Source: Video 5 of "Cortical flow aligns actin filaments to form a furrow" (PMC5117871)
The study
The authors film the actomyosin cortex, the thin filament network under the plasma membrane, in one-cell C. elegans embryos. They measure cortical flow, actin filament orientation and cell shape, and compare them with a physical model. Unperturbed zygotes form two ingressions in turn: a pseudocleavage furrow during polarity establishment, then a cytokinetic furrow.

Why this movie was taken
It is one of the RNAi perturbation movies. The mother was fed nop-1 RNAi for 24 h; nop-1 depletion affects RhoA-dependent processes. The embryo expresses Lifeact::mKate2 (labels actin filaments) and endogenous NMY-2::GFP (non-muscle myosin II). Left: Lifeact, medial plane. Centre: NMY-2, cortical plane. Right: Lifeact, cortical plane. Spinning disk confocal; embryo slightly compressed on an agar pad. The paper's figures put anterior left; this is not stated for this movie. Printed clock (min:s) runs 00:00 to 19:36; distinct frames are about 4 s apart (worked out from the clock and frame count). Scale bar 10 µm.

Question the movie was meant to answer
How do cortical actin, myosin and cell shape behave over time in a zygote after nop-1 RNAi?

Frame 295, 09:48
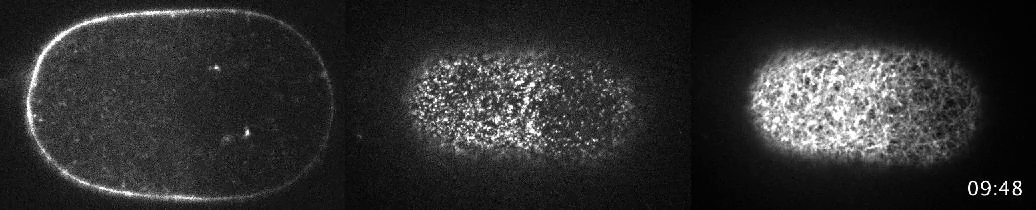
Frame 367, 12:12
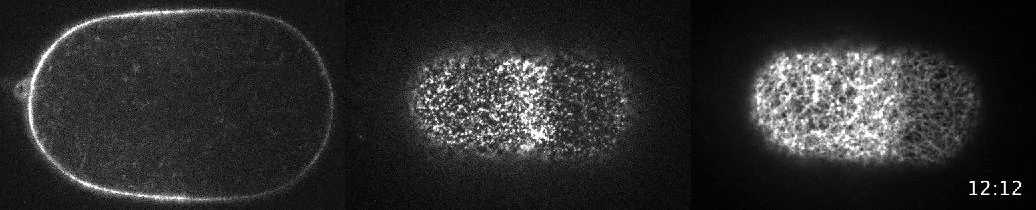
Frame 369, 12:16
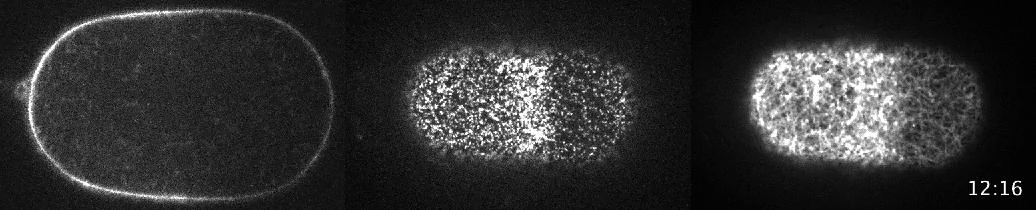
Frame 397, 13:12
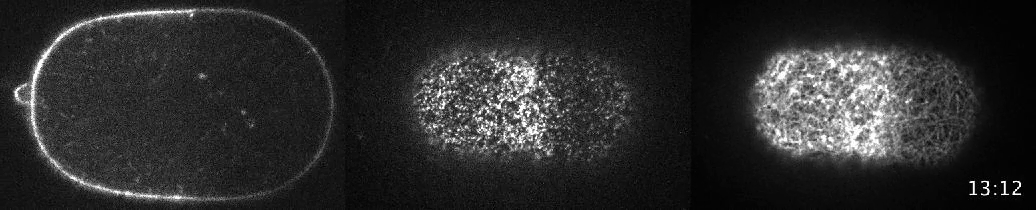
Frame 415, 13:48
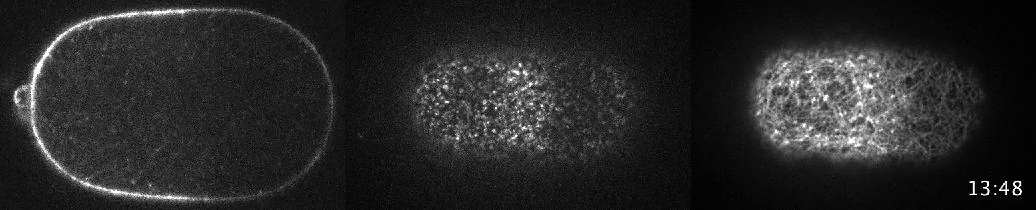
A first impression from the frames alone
A dense myosin band forms after flow has stopped, without aligning actin or ingressing. Seen: polarising flow near the posterior falls below about 1 µm/min by 08:40. A row of NMY-2 puncta then widens into a band across most of the surface, reaching about 1.6 times the anterior level by 12:12. The outline stays essentially smooth and the actin shows no transverse order. Known: the paper's unperturbed movie has a similar stationary boundary after pseudocleavage. Inference: the band is built mainly by local recruitment or retention, perhaps at a PAR domain border, and myosin amount alone does not set alignment or furrowing. Balanced tension on both sides, or poor load-bearing by clumpy actin, could explain why it stays inert.

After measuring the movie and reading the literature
Myosin band before division in untreated embryo too
A belt of the motor protein myosin builds up for a few minutes across the middle of this worm egg without pinching it; the one untreated egg that could be compared builds an equally strong belt at the same stage, and the surface flow has slowed rather than stopped.

What this movie cannot test comes first: there is no FRAP, PAR or CDC-42 marker, or tension measurement, and each condition is one embryo.

Between establishing polarity and dividing, the worm zygote passes through a quiet maintenance phase. In this nop-1(RNAi) embryo a belt of myosin builds up then, at the posterior edge of the actin-rich cortex. Its level relative to the anterior rises from 1.20 to 1.74 between 08:24 and 12:12. Brightness jumps occur but cannot create a ratio within a frame. Against a simple picture, the puncta-only ratio stays at 1.40-1.48 for most of that time, and actin rises relative to the anterior too, 0.89 to 1.12. The outline stays smooth to about 0.1 um, while the same measure detects the later furrow. Actin order is 0.00-0.14, against 0.35 at cytokinesis.

'After flow has stopped' is wrong. Flow slows from about 5 to below 1 um/min but still converges on the belt, and recovers to 1.2-1.6 while the belt is near maximum. Compression there stays 0.06-0.13 per min, within what the method resolves.

The belt is clear in 2 of 4 movies that show myosin at this stage. One is the untreated embryo, where it rises from 0.92 to 1.55 under similar compression. It is ambiguous in ani-1 and not clear in mlc-4. A nop-1 still in the source paper also shows it, though its untreated maintenance stills show no obvious narrow band. The belt is thus not exclusive to nop-1; that it is a general stage feature is an inference from one untreated embryo. The paper's profiles, including Figure 4-figure supplement 2, skip this stage.

How the belt is built remains open. Compression in the belt exceeds that in the anterior by 0.050 per min. Even if no myosin turned over, that would raise the ratio only 1.21-fold, about 1.25 after correcting the bias, against 1.37 observed. This favours some local recruitment or retention, but the shortfall is modest and actin's gain nearly matches flow alone. A PAR or CDC-42 border is plausible, since both shape the actin boundary, but untested.

Its inertness needs no new idea. The paper's fitted parameters give order near 0.03 at about 0.1 per min (calculated), and the paper measures about that in nop-1 embryos even at 0.2 per min. High myosin without alignment fits its existing claim. What remains of interest is what concentrates myosin at that edge.

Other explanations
1. Convergent flow alone (0.3). For: convergence in both embryos; actin gain matches the flow-only value. Against: no-turnover relative gain 1.21-1.25 falls short of 1.37, and any turnover lowers it. 
2. PAR/CDC-42 border recruitment (a subtype of the best explanation, 0.35). For: sits at the Lifeact step; posterior PARs and CDC-42 set the F-actin boundary. Against: no marker in any movie; untested. 
3. Early cytokinetic signalling (0.1). For: about 3 min before furrowing, nearby. Against: total NMY-2 falls first, and the later peak is about 3.6 um more posterior (x 182 -> 205). The band/anterior ratio does not fall between them (1.76-1.88 at f411-454), which counts in this rival's favour. 
4. nop-1-specific state (0.1). Against: untreated embryo has similar ratio and compression. 
5. Focus or display artefact (<0.03): ratio is within-frame and grows over minutes. 
6. Balanced tension or weak clumpy actin: not testable here, and not needed given weak compression.

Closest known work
Nearest: PMC5117871 (source, opened in passages and figures). Same: pictures the nop-1 band; says compression sets alignment. Left as new: measuring the band (1.20 -> 1.74), its residual convergence, and its match in one untreated embryo. 
PMC2323969 (opened, passages): maintenance-phase anterior F-actin becomes puncta; PARs and CDC-42 set its boundary. Differs: F-actin label, no myosin band in passages read. 
PMC6679585 (opened, passages): actin structures peak around the establishment-maintenance transition; CDC-42 keeps anterior enrichment. No NMY-2 band in passages read. 
PMC9799973 (opened, passages): nop-1(it142) embryos polarise ECT-2 with attenuated flow; pseudocleavage furrow lies at the edge of the myosin-rich anterior. Differs: earlier stage, furrow forms. 
PMC5354522 (opened, passages): separates advective from turnover/recruitment myosin fluxes. Differs: stage. 
PMC7710025 (abstract only): CDC-42 regulation of NMY-2 is needed for polarity maintenance. 
PMC2808230 (not in the open collection). A specialist maintenance-phase myosin paper recalled from memory (Small & Dawes) was not found, so an earlier description is likely but untested.

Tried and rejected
Focus, saturation and brightness jumps: do not explain within-frame ratios. Zero flow: rejected. nop-1 specificity: not supported by Video 1. My first estimate that unexchanged flow would be 'more than enough' (1.8-fold) compared absolute with relative gain; the matched band-minus-anterior test gives 1.21-fold, so I withdrew it. DV compression was equal in band and anterior (0.073 both), so it does not distinguish them. Ani-1 ratio not used: its reference lies at the dim, curved patch edge. Untreated outline measure was noisy (0.12-0.83 um, f345-481, maxima mostly away from the band), so smoothness there is only resolved to about 0.5 um. Literature searches did not return a description of the band.

